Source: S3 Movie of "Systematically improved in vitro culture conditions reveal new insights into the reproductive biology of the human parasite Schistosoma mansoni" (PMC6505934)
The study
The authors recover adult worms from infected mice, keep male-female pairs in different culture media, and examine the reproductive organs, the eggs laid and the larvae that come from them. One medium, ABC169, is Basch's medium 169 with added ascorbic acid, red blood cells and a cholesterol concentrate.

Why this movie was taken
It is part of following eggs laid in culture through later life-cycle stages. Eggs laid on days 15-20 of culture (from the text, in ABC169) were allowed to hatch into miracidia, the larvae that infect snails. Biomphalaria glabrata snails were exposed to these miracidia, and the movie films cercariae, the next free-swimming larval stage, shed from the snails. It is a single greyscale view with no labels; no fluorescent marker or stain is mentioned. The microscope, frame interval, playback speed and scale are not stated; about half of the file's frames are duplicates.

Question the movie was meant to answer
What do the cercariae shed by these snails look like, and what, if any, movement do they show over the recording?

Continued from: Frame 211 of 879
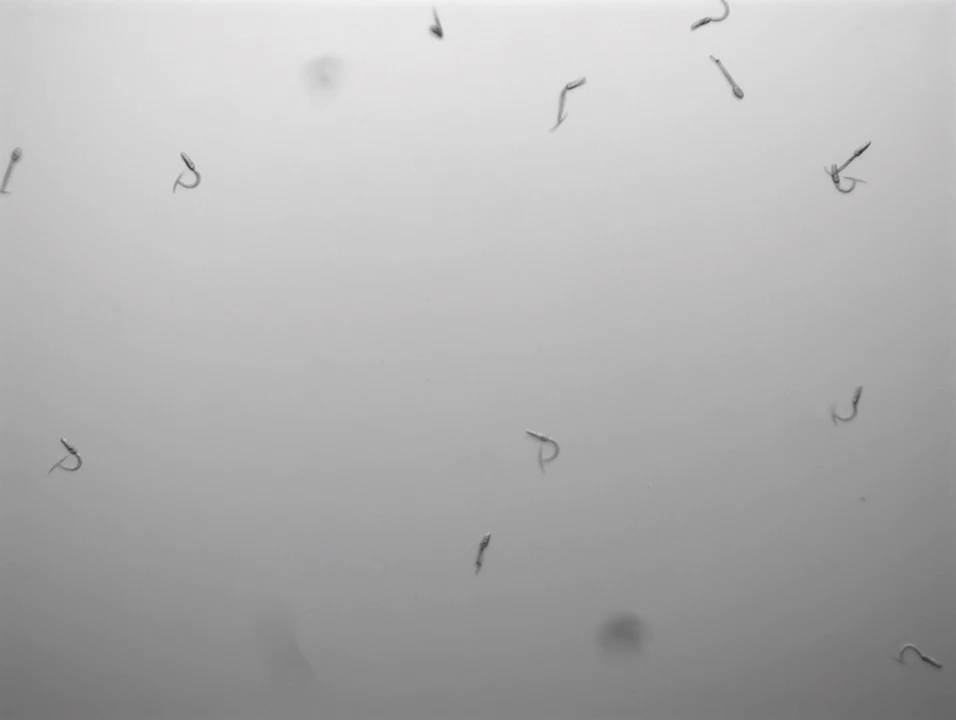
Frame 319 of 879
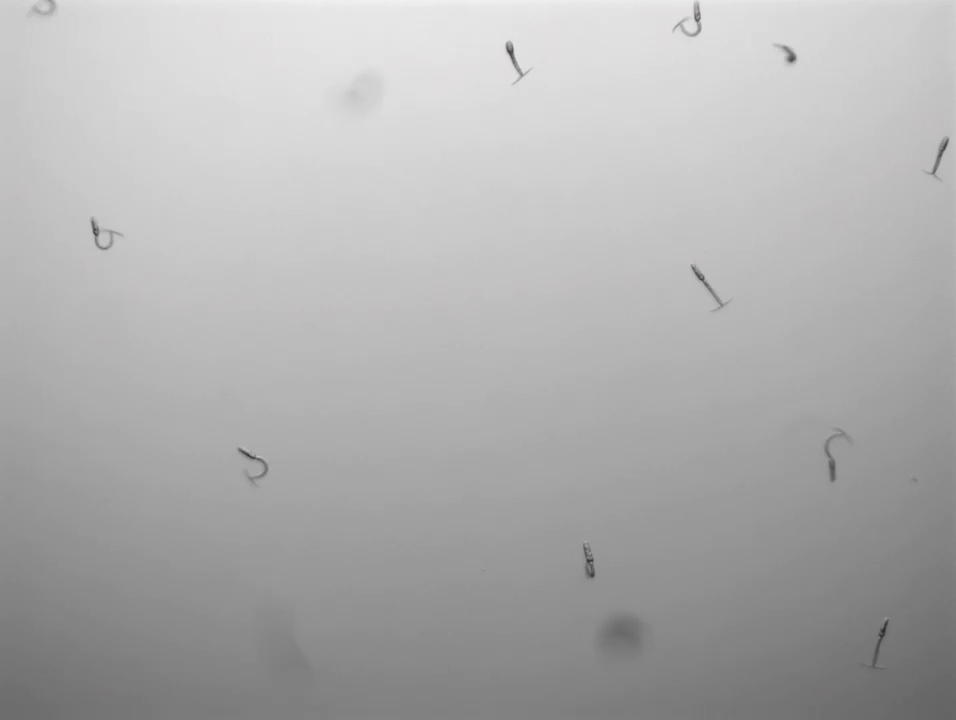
Individual cercariae are switching between swimming and rest in both directions. Four well-separated swimmers stop: the lower one early on, then one between the pair and the centre of the field, one near the top edge and one near the lower right. Each tail passes from hooks or bends to straight with the furca spread, and each larva then drifts. No neighbour touches them, so contact is not needed to end a bout. Meanwhile, a straight larva at the opposite edge hooks its tail and starts swimming, and the lower one begins to fold again in the last image.

The restarted member of the pair swims away furca first. While the two still overlap, its partner begins several tail strokes, then rests again as they part; touch might have roused it. At rest, the partner's slender body shortens by about two fifths and widens while its straight tail changes little, so the body wall contracts with the tail quiet. Other work describes immobility with occasional body elongation in passive *S. mansoni* cercariae [PMC9495596].

One swimmer covers four to five lengths, while another curves from downward to upward travel, so beating larvae can turn, perhaps through unequal strokes. The rounded larva near the top shortens in the tail too, which favours tilt there; it finally curls.

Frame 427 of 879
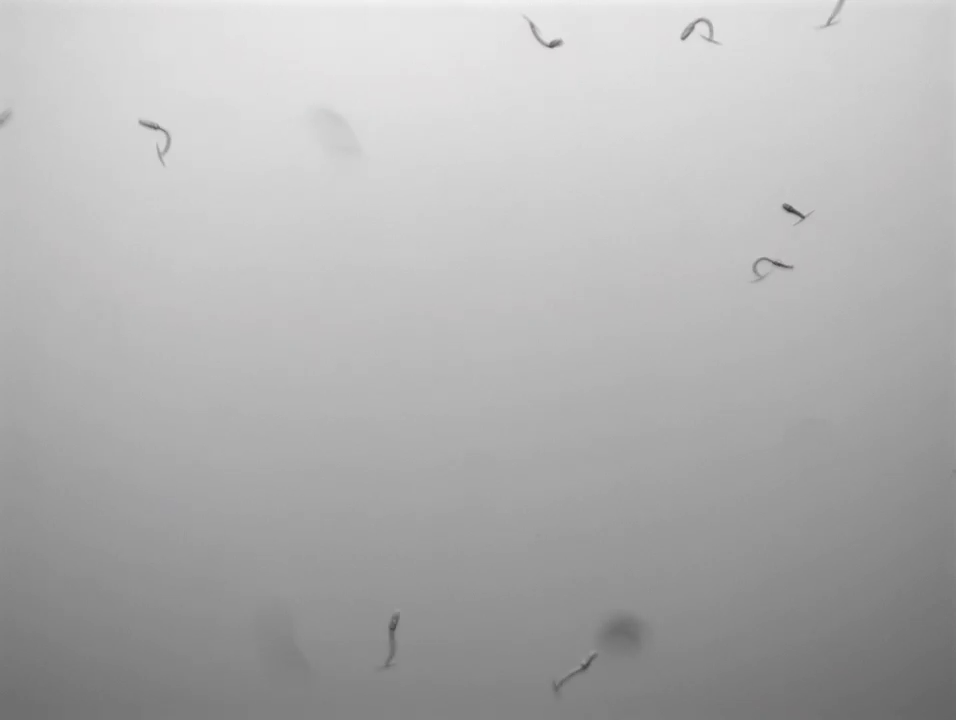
Four cercariae that had been resting return to swimming. The lower larva, straight for most of the previous interval, folds and beats from the first images with no neighbour close, then advances nearly two lengths. The one near the lower right coils its straight tail, beats and leaves the field, also alone; both starts look spontaneous. The rounded one near the top curls repeatedly and leaves. The one near the top edge begins bending while an approaching swimmer is still about one and a half lengths away, so touch did not start it, though moving water might have. The central larva keeps its spread-furca rest when another swimmer passes within about half a length, so a close pass does not start a bout at once. While at rest, these larvae drift in a similar direction at similar rates, sideways to the central larva's axis and faster than the speck. This fits passive carriage in a depth-dependent flow.

Steering is clearer now: the swimmer near the upper left turns through at least three-quarters of a circle, with its furca leading throughout, and another changes from upward to leftward travel. Other work lists circular, tail-first paths among normal cercarial swimming patterns [PMC2632657]. Unequal tail strokes or body roll could redirect thrust.

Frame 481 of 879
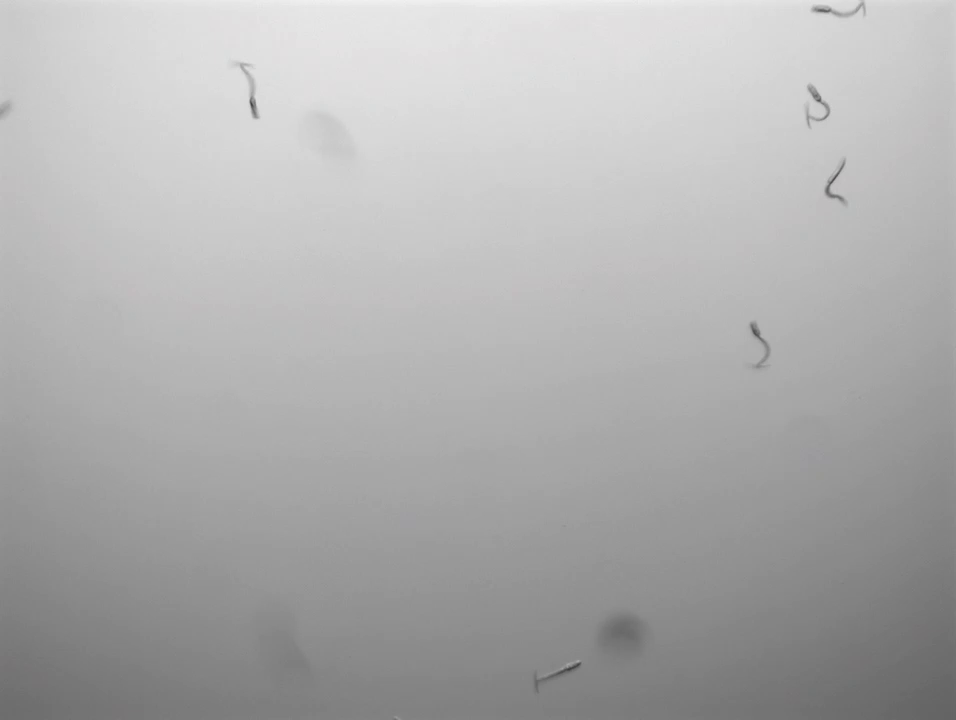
One cercaria begins a swimming bout while another ends one, so the two states still turn over larva by larva. The central larva that had rested with its furca spread starts to bend in the first images of the interval, curls in a foreshortened form and then extends to full length while beating. The swimmer that passed it is still only about one larval length away, so touch or moving water might have helped rouse it after a delay, although a spontaneous start is possible.

The lower larva hooks and bends its tail through about half the interval, then straightens with the furca spread and drifts slightly body first, opposite to its swimming direction. That backward drift fits a passive rest rather than coasting, and no larva lies close enough to have touched it.

The upper-left swimmer makes a sharp turn: its furca end swings from pointing down, through the right, to pointing up while the tail loops and unbends. Stronger bending on one side could steer it, though body roll remains possible. Below the upper-right corner, by contrast, a swimmer hooks to both sides yet advances about one and a half lengths on a nearly straight course. Two swimmers near the top cross without stopping. Others leave furca first, so the thinning field reflects departures, not larvae becoming inactive.

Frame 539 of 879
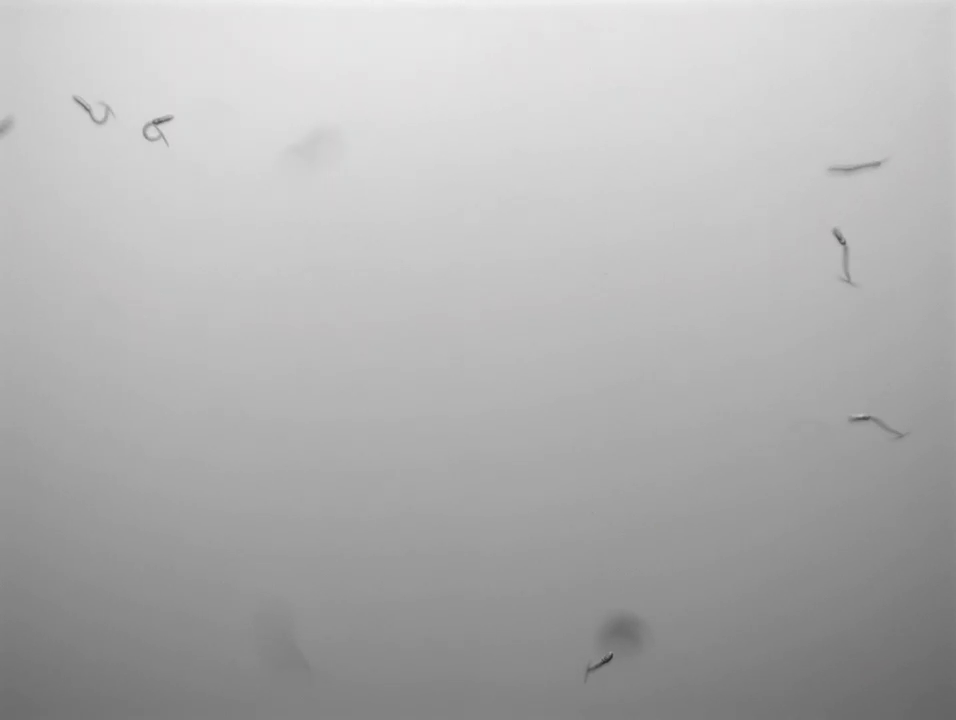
The upper-left cercaria keeps turning in the same rotational sense as before: its furca swings from pointing up, through left, to down as the tail hooks and loops. Repeated turns the same way suggest a sustained steering bias, probably stronger contraction on one side of the tail, though body roll could also redirect thrust.

By contrast, two swimmers on the right hold fairly steady courses, each advancing over two larval lengths furca first while alternating between hooks and straighter postures. One passes its short neighbour within about half a length without stopping. That neighbour first bends and swings widely but gains little ground and blurs, so it is probably swimming partly along the viewing axis. Soon after the pass it straightens and stops beating. The close pass might have ended its bout, but its tail stays visible only faintly and a coincident rest is just as possible.

The lower larva stays straight with its furca spread and shifts nearly one length body first. With no visible beat, this is probably passive drift. Its apparent length shrinks, which suggests tilt; body-first sinking, known from other work, could contribute. Another larva enters on the left, actively beating, as one leaves at the top.

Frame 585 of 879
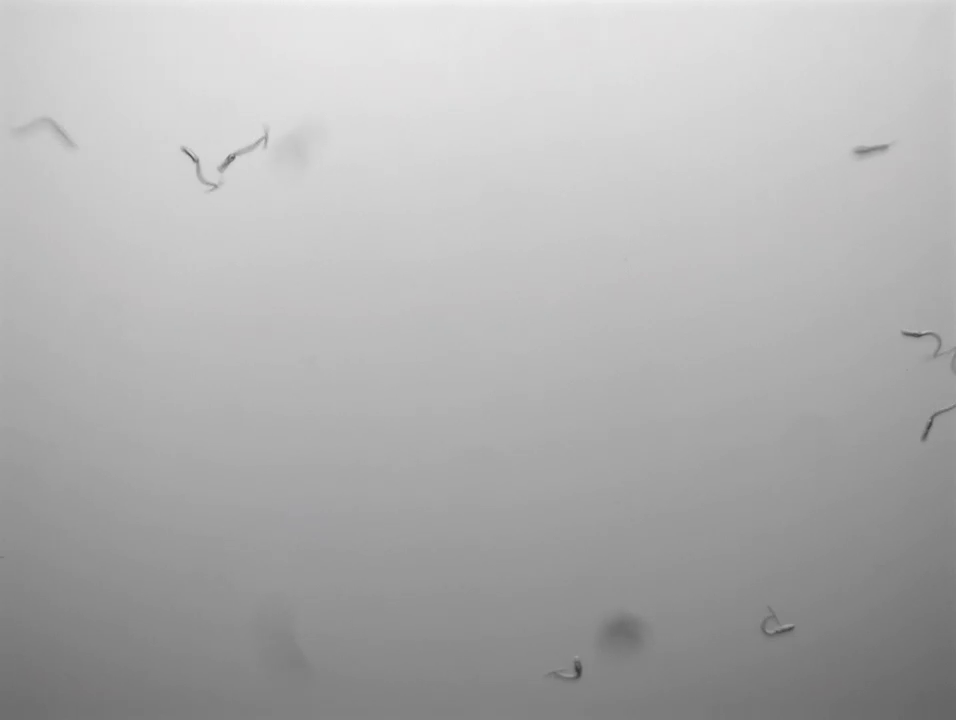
The lower cercaria restarts swimming, so its straight, body-first drift was another reversible rest. By the second image of this interval its tail has folded; it then passes through V shapes and hooks and gains about half a length, furca first. The nearest larva, just entering at the lower edge, is about three lengths away, so contact did not trigger the bout.

The upper-left larva keeps turning in the same rotational sense, its furca swinging from down, through right, to up and right. Since it began looping it has turned through roughly two full circles, which strengthens the idea of a sustained steering bias, though body roll remains possible. A second swimmer behind it gains about two lengths and closes the gap until its furca nearly reaches the leader's body. Their tails sometimes loop together but at other times differ, so they show no lasting synchrony; the approach could be chance.

On the right, two others advance furca first to the edge. There the upper one's tail meets that of a larva just entering from outside the field, and both are still bending. Above them, one larva stays straight and appears shorter, probably resting and tilting.

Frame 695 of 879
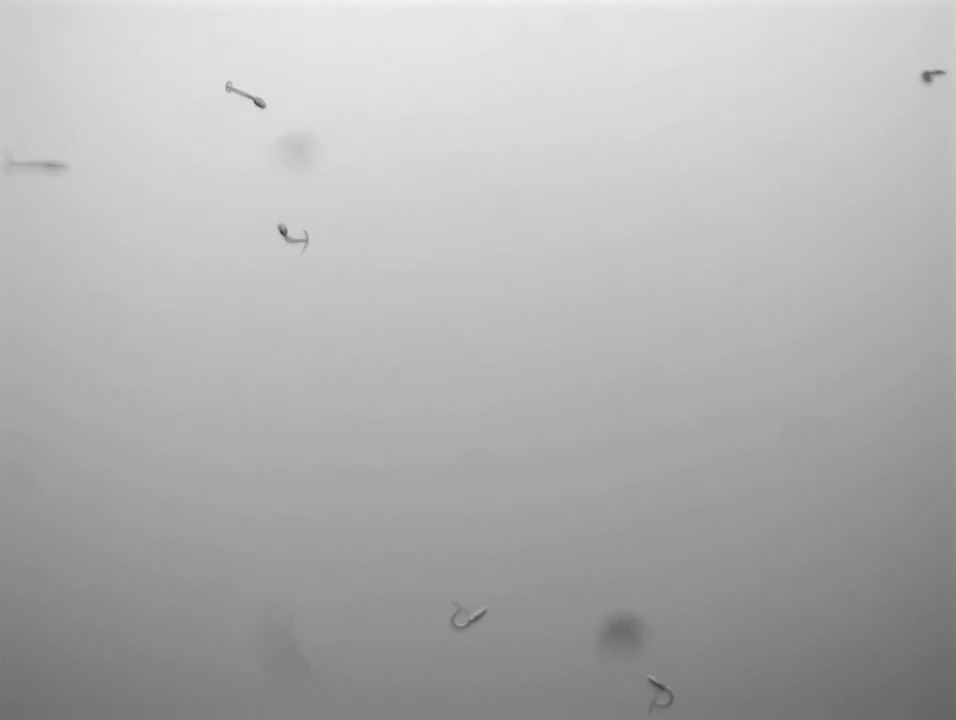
Two pairs of cercariae that had come close together end up at rest. At the right edge, two larvae keep bending for several images with their tails overlapping, then straighten with furcae spread in almost the same image. They hold that posture, one partly out of view, until they bend again and leave. A third larva just below also stops. Contact may have triggered the paired pause, but a crossing at different depths or coincidence could do the same.

The two swimmers at upper left instead separate first. The leader loops its furca from up-right to up-left, a further turn in the same sense, while the follower heads down-right, so their approach was probably chance. They are about two lengths apart when both straighten and then drift despite different headings. The blurred larva at far left also straightens with no neighbour that close. At rest, the leader's body shortens and rounds, extends, then rounds again while its tail stays straight, so the body wall probably contracts and relaxes with the tail quiet. The follower finally bends its tail, suggesting a restart while its partner stays straight.

The upper-right larva folds from a compact form into V and hook shapes and advances, so its rest was reversible too. Below, one swimmer turns from up-left to downward travel, still furca first.

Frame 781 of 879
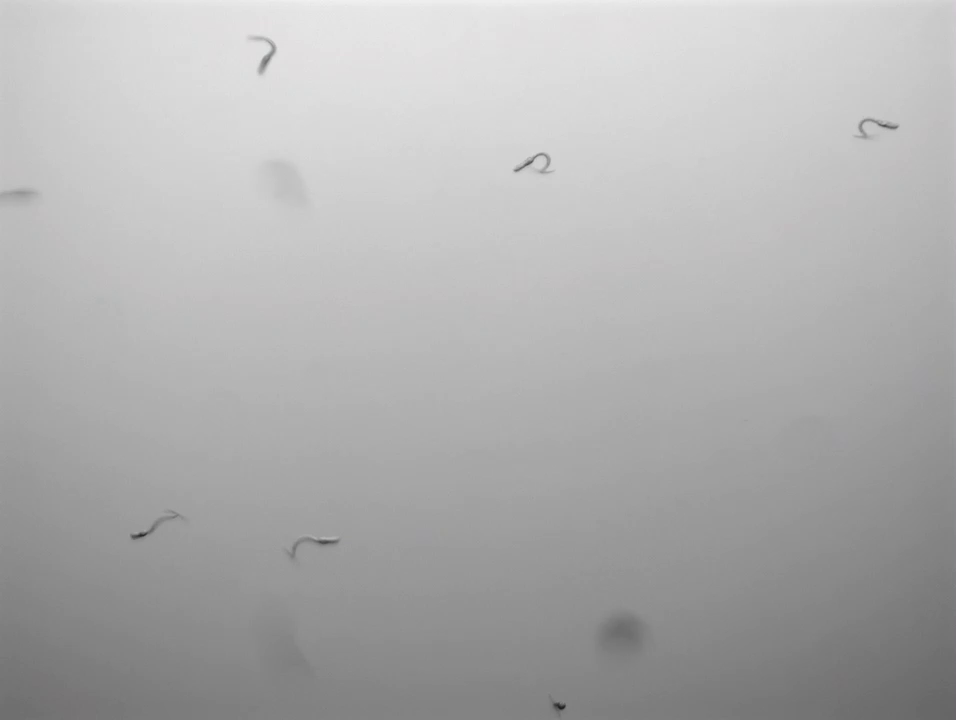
Both members of the resting upper-left pair return to swimming, but at very different times, which again points to each larva controlling its own bouts. The lower one is hooking its tail by early in the interval and then travels steadily furca first for roughly four larval lengths. Its partner holds a straight, spread-furca posture until near the end, when its tail finally hooks. By then the lower larva is several lengths away and no other is close, so this second restart is probably spontaneous. Early on the partner had shifted by about half a length, opposite to its previous slow drift, with its tail straight in the images. A brief unseen stroke or moving water could explain that.

Both bodies look slender again once the tails beat. This fits relaxation of a reversible body-wall contraction, although a change in tilt could look the same.

The blurred larva at far left remains straight and drifts slowly, by about half a length, still resting. Others enter furca first from opposite sides while the upper-right and lower-right larvae leave, so the remaining swimmers show no sign of waning activity.

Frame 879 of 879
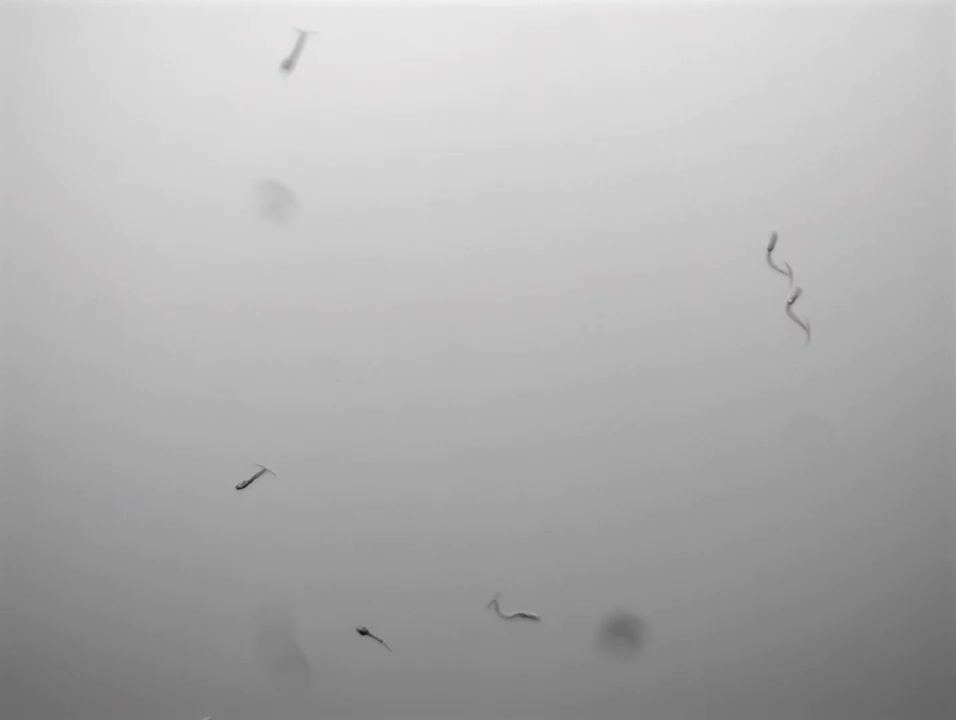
The cercariae are still alternating swimming bouts with reversible rests as the movie ends. The larva swimming at left loops its tail once more, then straightens with the furca spread and only drifts. The upper-left larva that had lately restarted goes out of focus while beating and gains little ground in this view, so it probably swims partly along the viewing axis; late on it too straightens with its furca spread. The left one's nearest neighbour is about one and a half lengths away and the other has none close, so touch did not end these bouts, which were probably spontaneous. Both look shorter at rest, through tilt, body contraction or both.

On the right, two swimmers turn and converge. One swings its furca from left through down to down-right over about three lengths; the other covers about three and a half. The trailing furca nearly reaches the leader's body, yet both keep beating. Chance convergence remains possible, as recording stops before any outcome.

The compact larva at the bottom extends to full length while advancing furca first, so it had been foreshortened. Another enters from below, and one curves out of view.

Overall, these snail-shed cercariae have normal gross form and vigorous, intermittent, steerable tail-first swimming. Whether they can infect a mammal is not tested here.

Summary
Cercariae are non-feeding larvae that swim on stored glycogen (known from other work). In this movie the tail bends to alternate sides and pulls the body behind it, furca first. Alternating contraction of tail muscle probably drives this, and the spread furca probably helps it push on the water. Times are frame numbers, because the interval is not stated.

By frame 13 about nine of thirteen larvae were beating, each advancing roughly half a length. Opposing headings ruled out a shared current. Straight larvae with the furca spread mostly drifted passively, then restarted (by frames 63, 427, 481, 585 and 781). Others stopped (by frames 179, 319, 481, 539 and 695), often with no neighbour close, so bouts are probably set mainly larva by larva. Swimmers also turned, clearly between frames 319 and 695. Fewer larvae remained at frame 879, at least partly because many swam out of view. Bouts and rests still alternated at the end.

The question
The movie answers the question clearly for gross form and movement. The shed cercariae have a compact anterior body joined to a slender tail ending in a furca (frames 1, 101 and 179). Most swim furca first in sustained bouts of looping and S-shaped beats (frames 13–101), turn (frames 319–630), and rest straight with the furca spread before restarting (frames 217–331, 615–781). Activity continues to frame 879. Tail-first straight and circular swimming and drifting with intermittent swimming are all described for *S. mansoni* cercariae elsewhere [PMC2632657].

It answers only partly for finer detail. Suckers and glands are not resolved. Beat frequency and speed in real units cannot be given without the frame interval and scale, and the beat is close to the sampling limit. The movie contains no control cercariae from worms matured in mice, so "normal" rests on other work. Infectivity is not tested.

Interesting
1. Twice, two larvae whose tails had overlapped for several images went straight almost together (by frames 155 and 601). Other overlapping or passing swimmers kept going, and many larvae stopped alone. Contact might sometimes trigger a pause. My confidence is low, because coincident rests or a crossing at different depths fit too. Touching tethered larvae with a fine probe, with sham approaches as controls, would test it.

2. One swimmer looped in the same rotational sense for more than two full circles (frames 309–630), while others held nearly straight courses. This could reflect stronger tail contraction on one side. I am confident of the turning but only moderately so of its cause, since body roll could contribute. High-speed filming from two angles would separate roll from uneven strokes.

3. Some resting bodies became shorter and rounder while the straight tail changed much less (frames 255–279), and one body lengthened and shortened again at rest (frames 631–703). Body-wall muscle probably works while the tail is quiet, which fits the occasional body elongation reported in passive cercariae [PMC9495596]. My confidence is moderate, because tilt also shortens some resting larvae. Three-dimensional imaging of body length and width through rest and restart would decide.

